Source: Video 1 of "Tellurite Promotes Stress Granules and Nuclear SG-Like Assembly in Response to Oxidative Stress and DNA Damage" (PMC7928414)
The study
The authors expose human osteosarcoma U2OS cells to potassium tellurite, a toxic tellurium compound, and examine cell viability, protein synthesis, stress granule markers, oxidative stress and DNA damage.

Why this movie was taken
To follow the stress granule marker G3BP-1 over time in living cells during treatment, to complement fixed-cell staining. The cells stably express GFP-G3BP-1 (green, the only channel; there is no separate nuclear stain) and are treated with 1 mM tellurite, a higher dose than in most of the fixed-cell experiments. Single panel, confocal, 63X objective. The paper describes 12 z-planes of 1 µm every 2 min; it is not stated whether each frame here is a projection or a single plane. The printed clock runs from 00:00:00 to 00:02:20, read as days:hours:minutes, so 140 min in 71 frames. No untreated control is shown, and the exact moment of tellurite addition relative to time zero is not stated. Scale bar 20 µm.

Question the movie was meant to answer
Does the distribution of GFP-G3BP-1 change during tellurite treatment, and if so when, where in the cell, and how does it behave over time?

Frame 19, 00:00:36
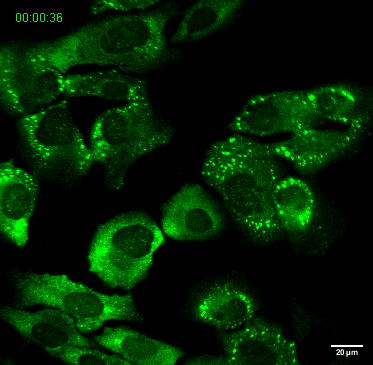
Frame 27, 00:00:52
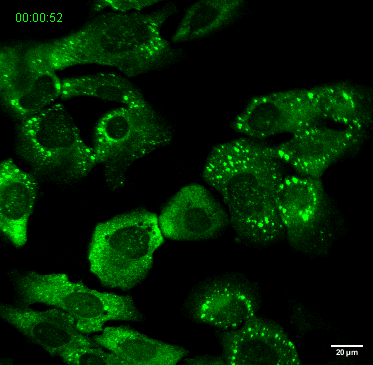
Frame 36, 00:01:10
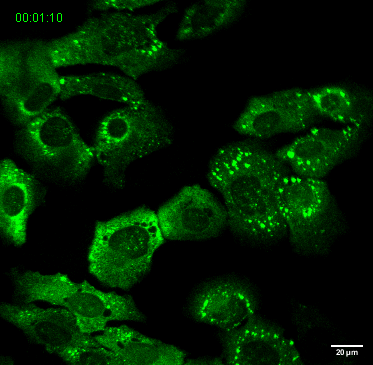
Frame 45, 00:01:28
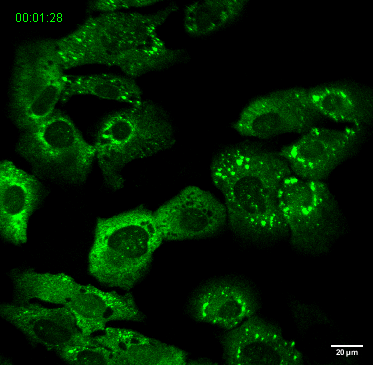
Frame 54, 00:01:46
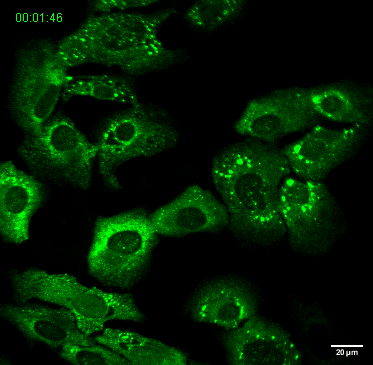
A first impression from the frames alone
G3BP-1-free spaces swell and then collapse close to nuclear compaction. Seen: round clear spaces enlarge from about 46 min beside the brighter cell's nucleus, fill its partner at 84-88 min, then vanish by about 96-104 min as the brighter cell's nucleus shrinks. The lower-left elongated cell repeats this at 108-116 min. The dim elongated cell stays full of clear spaces. Known: thiol-reactive stress can dilate the ER in other cells. Inference: ion and water control may fail in two stages, swelling and then emptying of a membrane compartment. The organelle is unidentified.

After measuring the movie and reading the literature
Clear bubbles swell, then shrink, in tellurite-treated cells
In one movie of tellurite-treated human cells, bubbles that exclude the green protein grew in six cells and disappeared from view or nearly so in four of them, but their link to the shrinking outline of the nucleus is inconsistent and their identity is unknown.

The tests that would settle this cannot be run: there is no untreated movie, organelle marker or z-stack. What follows concerns six cells in one movie.

Six cells under 1 mM tellurite were seen to develop spaces that exclude GFP-G3BP-1. In four, tracked spaces grew and then vanished or nearly vanished. The clearest rose to 27 square micrometres at frame 47 and was gone at frame 59; the bright cell and its partner lost theirs by frame 53; the elongated cell kept only small remnants. In the fifth, the round upper-left cell, the largest space also shrank, between frames 59 and 67, but smaller ones remained. The sixth, thin and dim, stayed vacuolated. Eight right-hand cells showed none obvious in nine frames. Not every cell was scored.

Drift, fading and saturation do not account for this. A field-wide focus jump is unlikely because a neighbour's nuclear section stayed at 192-196 square micrometres. A change in height of each cell is not excluded. The lower-left upper cell's footprint fell 11 percent while its space was going, and fine texture in the bright cell declined, although that cell's footprint and total signal changed only a few percent.

The nuclear link is weak. In the bright cell the two events overlap; in the partner and lower-left upper cell most nuclear shrinkage follows, with less reliable outlines. In the round cell the nucleus had halved by frame 31, before large spaces were detected, and the main space was lost about an hour later. Two other cells shrank their nuclei without large spaces. Section area is also not volume.

The likeliest reading is swelling and later shrinkage of some membrane compartment. Which one, whether tellurite rather than the Tyrode medium is responsible, and whether ion control fails in two stages are all untested.

The paper does not report it. All its figures were opened; only Figure 3 shows this experiment, ending at 70 minutes with the partner's dark spots visible but unmarked. The nearest paper read, on selenite in HeLa cells, found vacuoles with nuclear condensation in fixed cells, increasing to 24 hours. The swelling is therefore ordinary toxicology; only its live timing and loss under continuing stress is left as possibly new, on four cells.

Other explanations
1. Spaces leave the optical section as each cell contracts or rounds (about 0.3). For: frames look like single planes; lower-left upper footprint falls 11% and bright-cell texture falls during loss. Against: smooth shrinkage of several spaces together; nucleus stays in section; bright-cell footprint falls only about 4% and summed GFP 2-3% at f45-55. A field-wide focus jump is unlikely: edge-cell nucleus 192-196 um2, its texture roughly steady and the central cell's only drifting down. Needed test: the original stacks.
2. Tyrode, imaging or culture stress rather than tellurite causes the swelling (about 0.2). No untreated movie. Untreated cells in Figures 4 and 5 show no obvious large spaces, but they are fixed cells from other experiments, and the 0.6 mM tellurite panels show none obvious either.
3. Rupture with GFP entering (about 0.1). The floor rises, but area shrinks instead of filling at constant size.
4. Tubulation or fragmentation of swollen endosomes or macropinosomes. Fits shrinkage with small remnants; cannot be separated here.
5. Extracellular gaps or folds. Unlikely for perinuclear round spaces; possible for some edge features.

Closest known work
Nearest: PMC4000118 (opened, passages). Selenite, a related oxyanion, gives cytosol vacuoles, mitochondrial swelling and nuclear changes in HeLa by EM from 3 h. Same: vacuolation with nuclear condensation. Differs: fixed cells, vacuoles increase to 24 h, no reported loss.
PMC6385239 (opened, passages): thiol-reactive gambogic acid dilates ER and mitochondria, blocked by thiol antioxidants. Differs: organelles identified, slower, no such loss in passages read.
PMC5342458 (opened, passages): review dividing vacuolation into transient (only during exposure) and irreversible (death-linked).
PMC11599563 (opened, passages): hypotonic vacuoles go away gradually after isotonic medium returns. Differs: stimulus removed.
No tellurite-vacuole paper in mammalian cells was returned (searches 15, 34).
Left as new: live timing of swelling then loss under continued tellurite, in 4 of 6 cells of one movie.

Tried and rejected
Corrected from my first report: I had said the round upper-left cell keeps its spaces; tracking shows its largest one shrinks and is undetected from f67, though small ones remain.
First void detector picked nuclear rims and gaps; a check gave no output; annulus area for the two upper-left cells included background; trackers failed for the bright cell before f41 and, until a check, for the round cell; before f41 a check outlines the round cell's nucleus, not a space. Partner footprint could not be measured and one bright-cell value (f43) merged with a neighbour. Dim lower-left nuclear contour failed after about f31.
Artefacts: drift 0-1 px, smooth fading 33 to 29, saturation under 0.8%. Local height change: tested, not excluded.

